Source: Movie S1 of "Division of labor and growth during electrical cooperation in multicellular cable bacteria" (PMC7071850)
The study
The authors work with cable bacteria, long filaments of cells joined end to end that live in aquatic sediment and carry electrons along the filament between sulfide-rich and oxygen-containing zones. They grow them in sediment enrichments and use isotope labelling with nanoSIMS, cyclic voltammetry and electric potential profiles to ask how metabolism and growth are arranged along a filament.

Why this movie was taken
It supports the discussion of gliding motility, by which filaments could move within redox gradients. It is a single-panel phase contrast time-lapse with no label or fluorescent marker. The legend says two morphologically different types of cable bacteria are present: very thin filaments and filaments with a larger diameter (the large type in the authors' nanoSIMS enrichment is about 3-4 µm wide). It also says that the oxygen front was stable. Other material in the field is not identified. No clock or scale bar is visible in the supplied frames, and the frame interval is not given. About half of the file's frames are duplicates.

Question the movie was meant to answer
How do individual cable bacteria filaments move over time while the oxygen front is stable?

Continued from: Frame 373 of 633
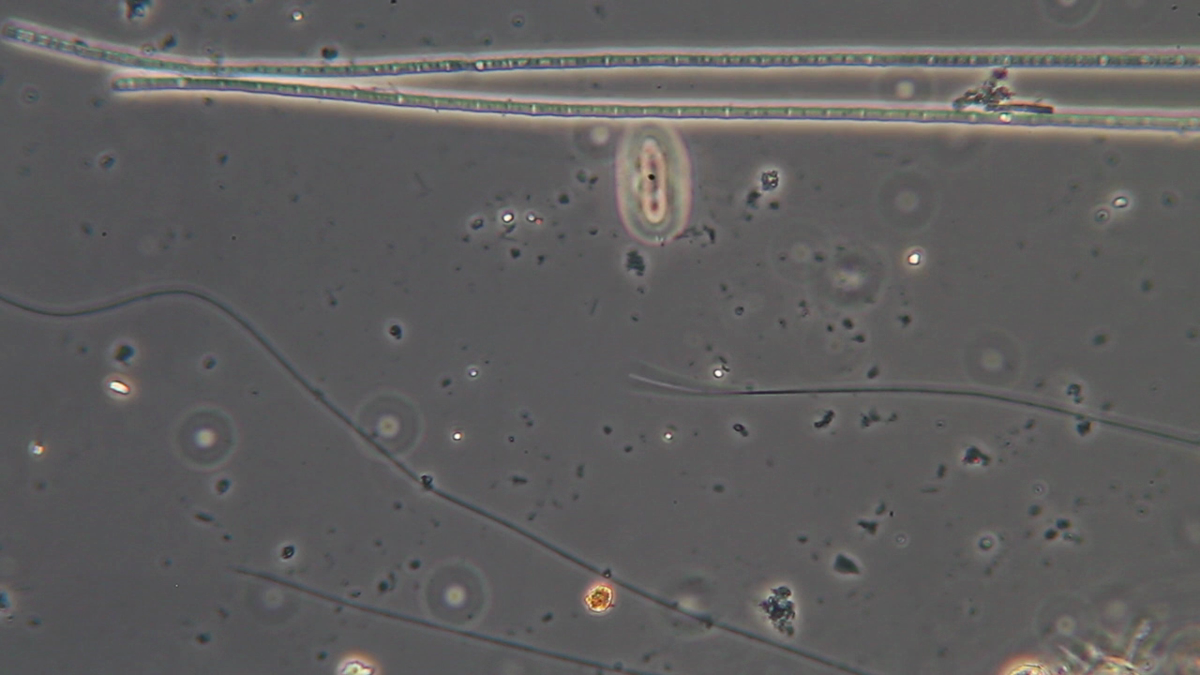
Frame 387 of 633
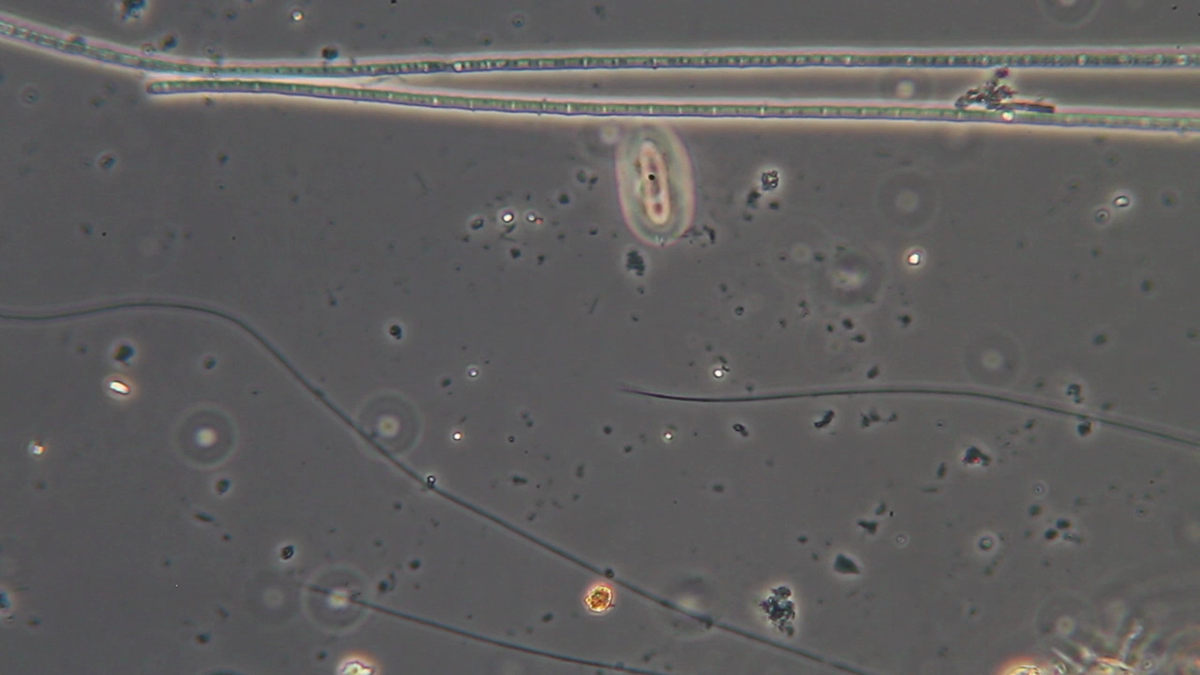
The swimmer has stopped and holds its place beside the lower large filament with its body barely turning, yet the filaments keep moving, so continued swimming past them is not needed for their motion. The lower large filament withdraws steadily while its neighbour glides forward, its tip leaving view and its refractile mark advancing. The debris clump hardly moves, so the lower filament slips beneath it.

The long thin filament keeps flattening its wave over a shaft that stays nearly in line. This slower relaxation probably reflects residual bending released against drag and adhesion.

The snagged filament's end sharpens from a doubled blur into a single tip and edges forward, so it has probably settled back toward the surface.

The short thin filament's visible tip, unchanged at first, then jumps backward in one short step. The shaft behind stays in line, and no doubled blur remains where the front lay, so rapid withdrawal is more likely than the front lifting out of focus, though no mark along it shows sliding. A small round body, moving independently of nearby particles, comes to overlie it, but contact cannot be established.

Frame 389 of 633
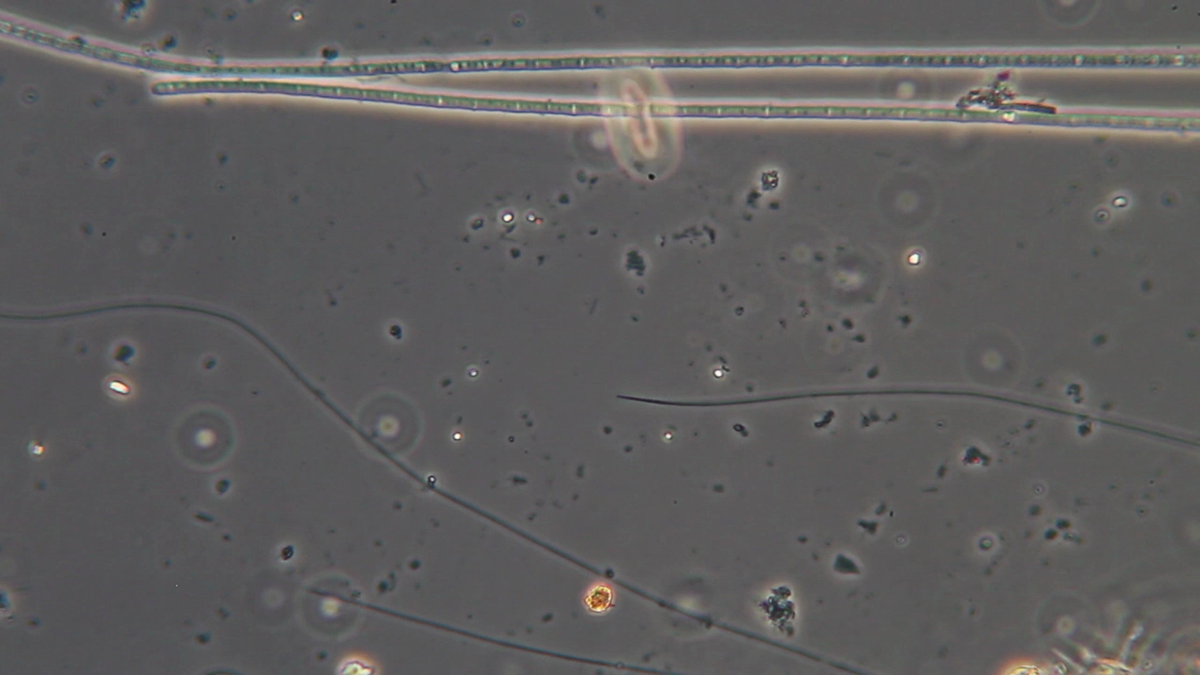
The protist starts swimming again and passes over or under the lower large filament, which continues its own slow withdrawal. The swimmer advances about half a body length while the filament's tip and several bright marks along its chain shift back by a small, similar amount. That matched shift means the whole chain is sliding, not shortening near its tip. The filament stays sharp and unbent through the swimmer's transparent body, again supporting different planes. The dark spot in the swimmer's middle is now at its trailing edge without having moved, so it is a particle outside the cell.

A nearby out-of-focus body shifts sideways and slightly backward, possibly in the swimmer's wake. The snagged filament's tip becomes sharp and deflects slightly, supporting its return toward the surface; the wake could have helped.

The short filament's front shows through the small round body's halo and lies slightly farther back than before, supporting the rapid withdrawal suggested earlier. The upper large filament barely moves in this interval.

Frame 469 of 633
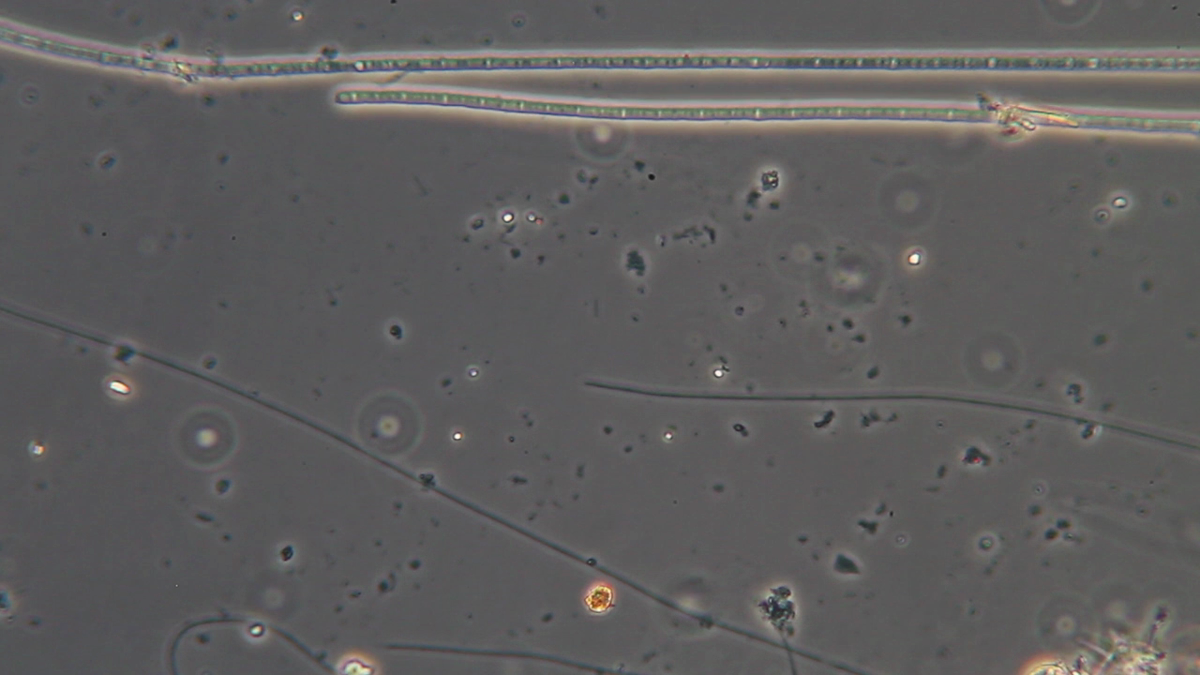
The large filaments keep separating. The lower one withdraws steadily, its bright marks moving back with its tip, while its neighbour glides forward about half as far, slowing to roughly a third of its starting speed. A free debris clump drifts in, sticks to the upper filament and is then carried backward past stationary particles while that chain advances. It lies ahead of the lower filament's retreating tip, with a widening gap and no visible contact, so the upper filament's own surface, probably its moving slime or adhesins, is the likelier carrier. The older clump stays almost in place and turns over as the protist pauses beside it. The protist may have nudged it, but feeding is not shown.

The long thin filament straightens almost completely and its attached specks creep forward, so slow gliding probably helps carry slack out of view. The snagged filament also advances steadily, its wave flattening.

The short filament's sharp tip keeps withdrawing and swings sideways, then stops and edges forward again, so its earlier jump began a real retreat. Beyond it, another thin filament rises into view as a widening arch, probably buckling as cells push length toward a held portion. Reversal is thus not confined to one type.

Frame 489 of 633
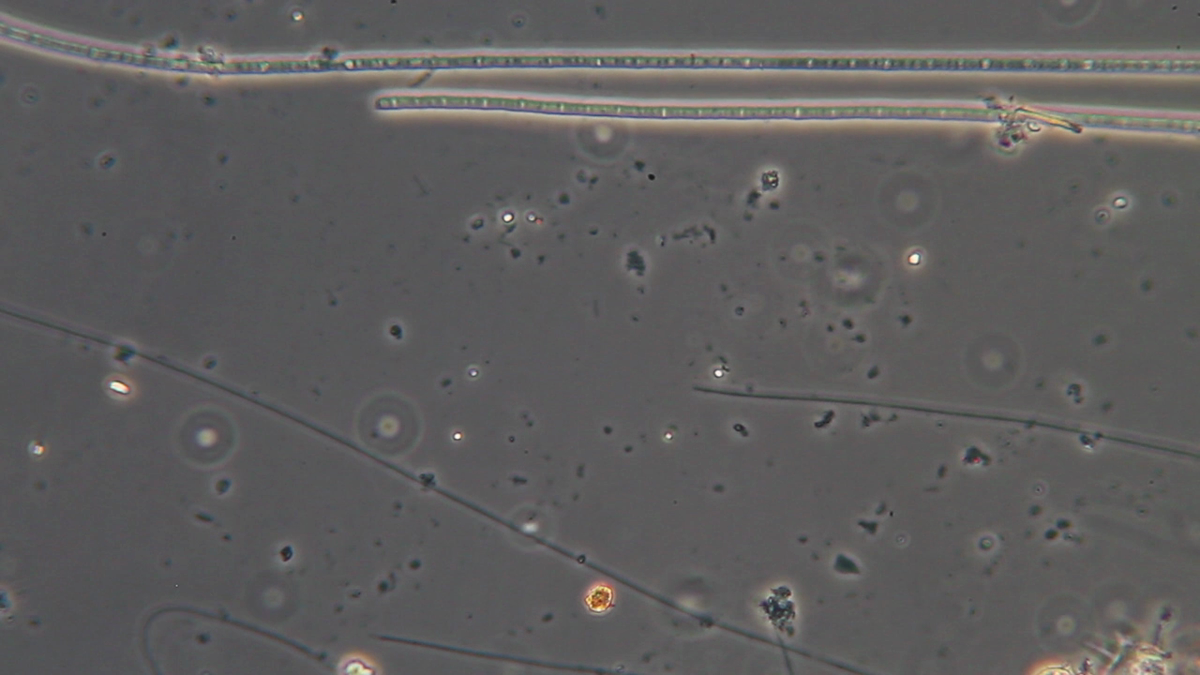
The snagged thin filament reverses abruptly. Its tip had all but stalled, then it jumps back within one short step past stationary particles and straightens its remaining wave, while the last part of the interval adds only a little more. Relaxing a bend with the rear held would have pushed the tip forward, so retreat with straightening suggests a pull from its unseen part. Probably the front was stuck while tension built up, then slipped free; the jump looks too fast for ordinary gliding, and no swimmer is visible beside it.

The lower large filament instead withdraws steadily, its bright marks keeping pace with its tip. It slides beneath its debris clump, which pivots almost in place. The upper filament slows further, from a glide to a creep, yet the clump on it keeps moving backward. It still lies clear of the neighbour's tip, consistent with conveyance by the upper chain's own surface.

The arched filament widens gradually, supporting continued buckling. The short filament's retreat has ended, and its tip edges forward. The long thin filament holds its straight course, though a speck on it creeps forward, consistent with slow gliding.

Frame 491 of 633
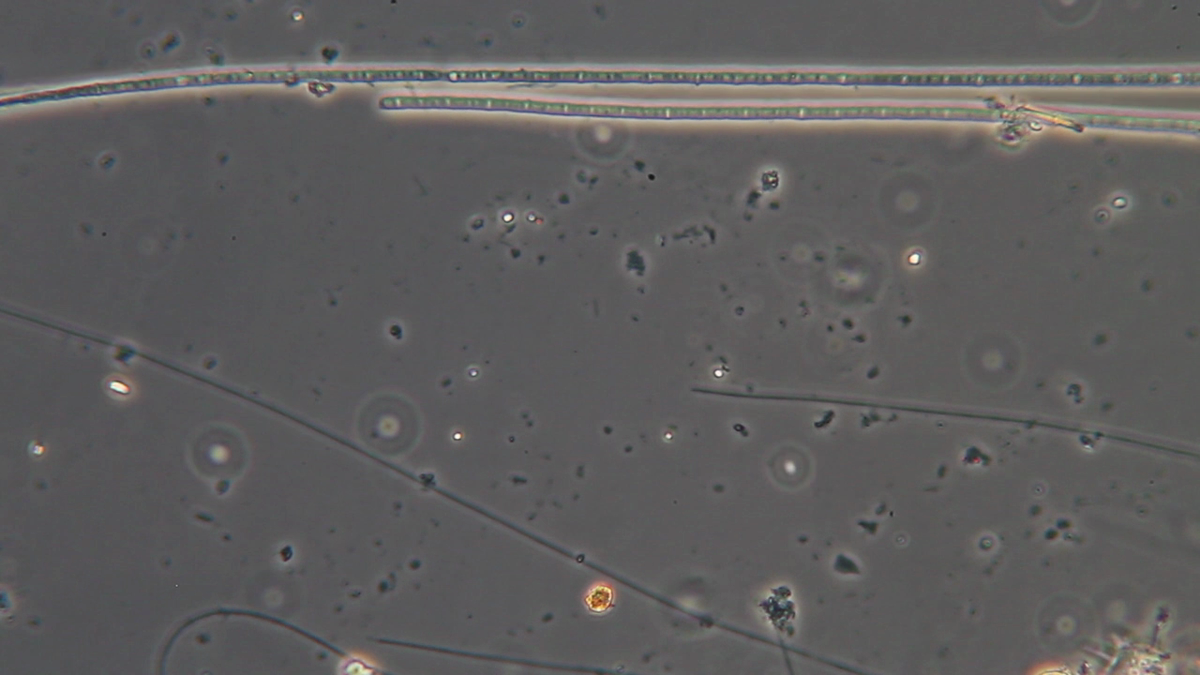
The upper large filament abruptly snaps back and sideways, ending its slow forward glide for now. Several bright marks along its chain and its debris clump appear to jump backward by a similar distance, so the whole filament probably recoils with the clump attached. Its front flips from curving away from its neighbour to bending toward it, and the shaft shifts sideways, leaving stationary particles behind.

The lower filament withdraws only slightly, so neither bulk flow nor its slime drag readily explains the jump. Probably the upper filament built up strain against an unseen obstacle or hold, then lost grip along much of its length. Reversal of the bend resembles buckling under compression, though a pull from its unseen rear remains possible. Stick and release thus seems to affect both types.

The arched thin filament also shifts in the same direction, with its bend changing shape; whether the two events are linked is unclear. The snagged and short filaments edge forward, so the snagged one's retreat has paused.

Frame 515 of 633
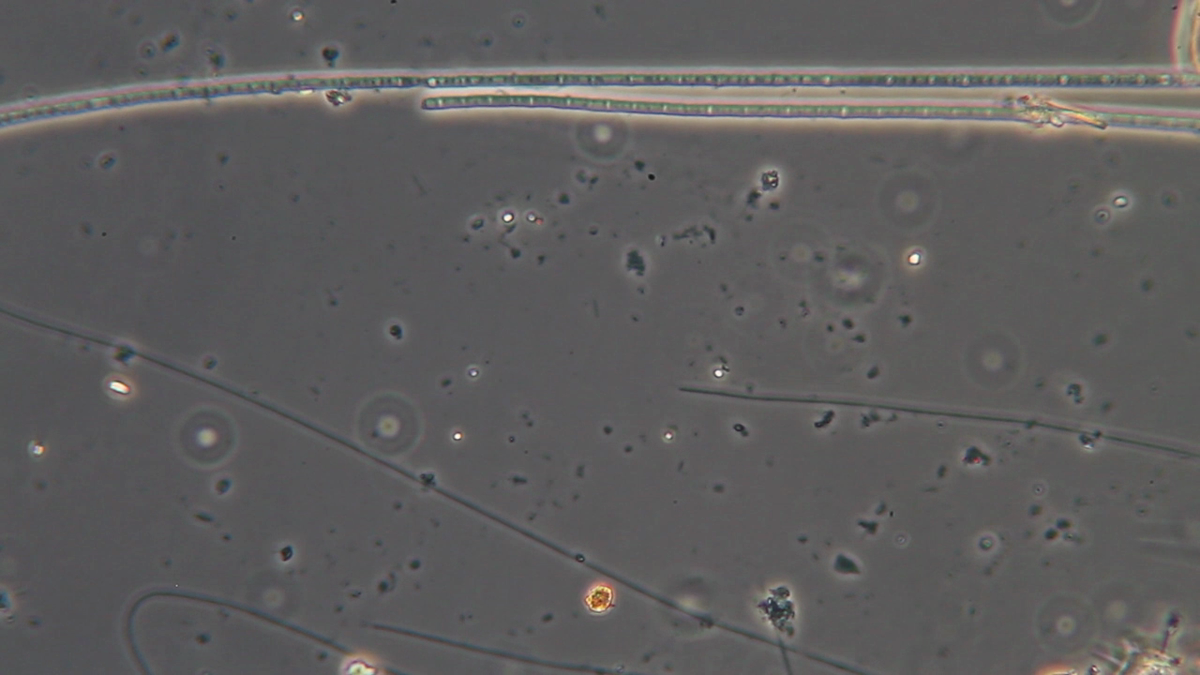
The upper large filament resumes gliding forward after its recoil. A bright mark along its chain creeps ahead, while its front bends farther toward the side it snapped to, so propulsion survived and the jump was probably a brief mechanical release. Its debris clump moves the opposite way, backward along the chain. It still lies ahead of the retreating neighbour's tip without visible contact, so the upper filament's own surface probably conveys it.

The lower filament withdraws steadily. Its own clump now follows for more than half the distance, where earlier it mostly pivoted in place, so grip between slime and debris probably varies.

The arched thin filament's loop grows taller and wider and begins to hook over, in small steps. This fits cells continuing to push length into a held or slowed section. The snagged filament advances slowly, so its abrupt retreat did not become sustained reversal. The short filament edges forward as its tip swings sideways. The long one barely changes.

A large, bright-edged body reaches the upper filament's far end only at the close, too little visible to identify.

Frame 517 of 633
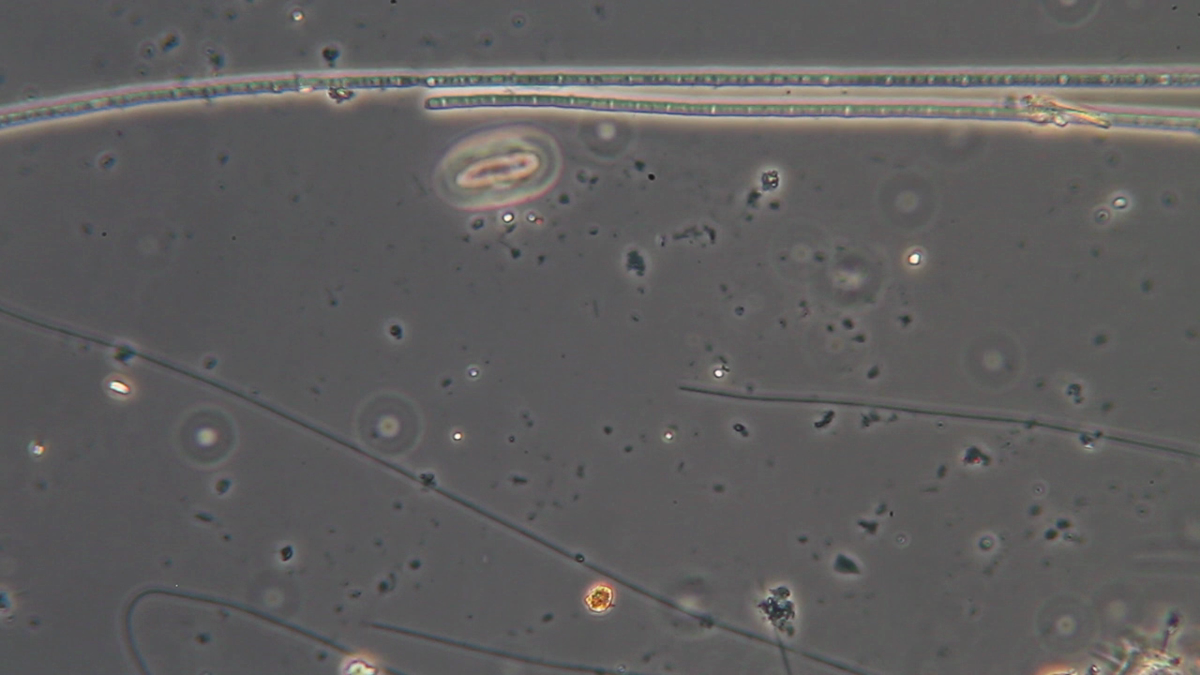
A swimming cell, probably a protist, now lies beside the lower large filament's tip. It is likely the bright-edged body that had just reached the upper filament's far end, now gone from there. If so, it covered roughly six body lengths between consecutive distinct images, while particles around it kept their places. Such speed fits ciliary or flagellar swimming, though no appendages are resolved. Its concentric bright outlines mean it is well out of focus, so its true size, inner structure and identity with the earlier visitor cannot be judged.

The lower filament's nearby free tip is not deflected and merely withdraws slightly. The cell probably swims in another plane, and a thick, surface-held chain should resist its wake better than the lifted thin filament that swung earlier. The upper filament creeps forward at most slightly, while its debris clump edges backward with the retreating neighbour, as before. The thin filaments barely change, and nothing indicates grazing.

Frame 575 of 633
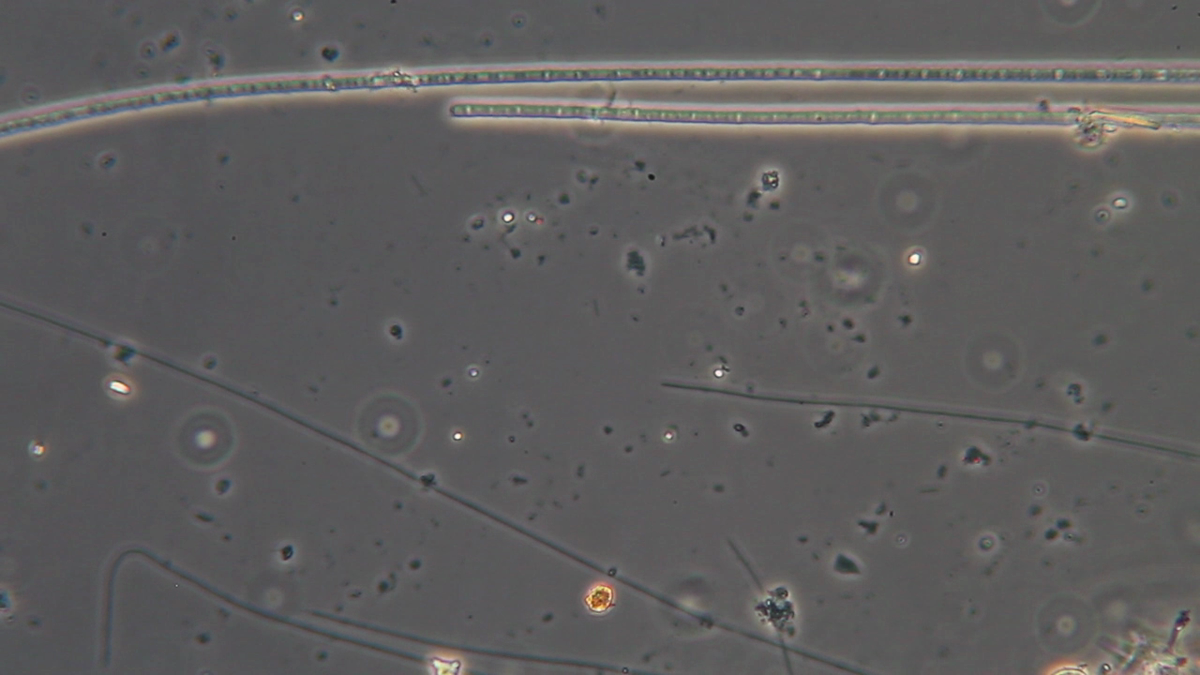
The lower large filament switches direction. It withdraws steadily, stops within a few frames, pauses briefly, then glides forward again, with bright marks along the chain following its tip. This turnaround without recoil suggests reversal of its own propulsion, though an unseen pull is possible. The swimmer beside its tip leaves shortly before the stop, so a link cannot be excluded, but no contact is seen; the oxygen front was reported stable. The upper filament slows almost to a standstill.

The debris clump on the upper filament keeps moving backward even after its neighbour turns forward, which further favours conveyance by the upper chain's own surface, probably its slime. It also shifts from the filament's lower edge to its upper, so its path may wind around the chain.

The arched thin filament recoils partway. Its loop deepens, then in one short step its crest drops, its downturned limb springs outward and a bright debris lump on its shaft jumps backward with it. The arch then rises again, so pushing resumes.

A previously hidden thin filament pushes out past debris and crosses the long one without visibly bending it. The short filament accelerates forward, and the snagged filament advances steadily. A speck on the long filament now moves backward, so specks are poor evidence of that filament's gliding.

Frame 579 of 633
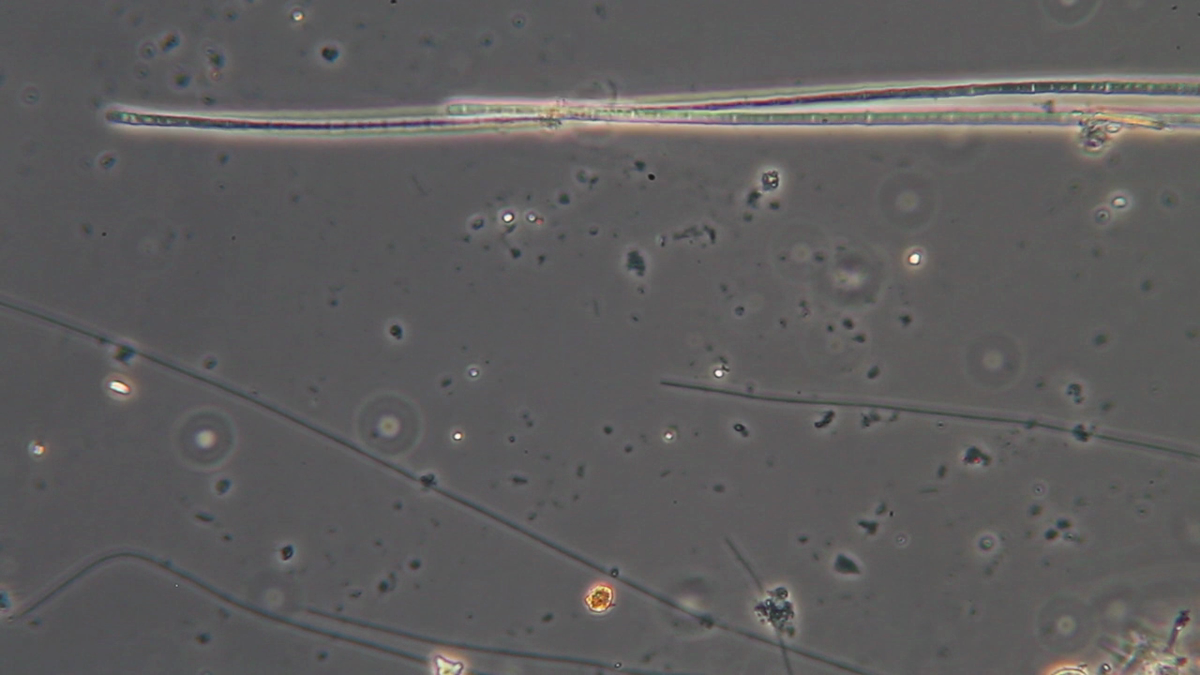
The upper large filament recoils again, about a third farther than before, and ends up lying across its neighbour. After nearly standing still, in one short step its hidden tip jumps back into view, and its debris clump shifts rearward by roughly ten filament widths along with the chain. The front then sweeps sideways past the lower filament's tip, with only slight further retreat. Stationary particles and the barely moving lower tip rule out bulk flow. Probably its front had caught while its cells kept pushing, and stored strain was released, though a pull from its unseen rear is possible. The filament now blurs while the lower tip shows through, so they probably cross in different planes. The clump that crept rearward along this chain now jumps with it, suggesting slime that yields slowly but grips during fast movement.

Slightly later, the arched thin filament's downturned limb springs outward while its crest and shaft nearly hold, as expected if a held portion came loose. Its motion follows the recoil and runs the other way, so a shared pull is unlikely. The other thin filaments barely move.

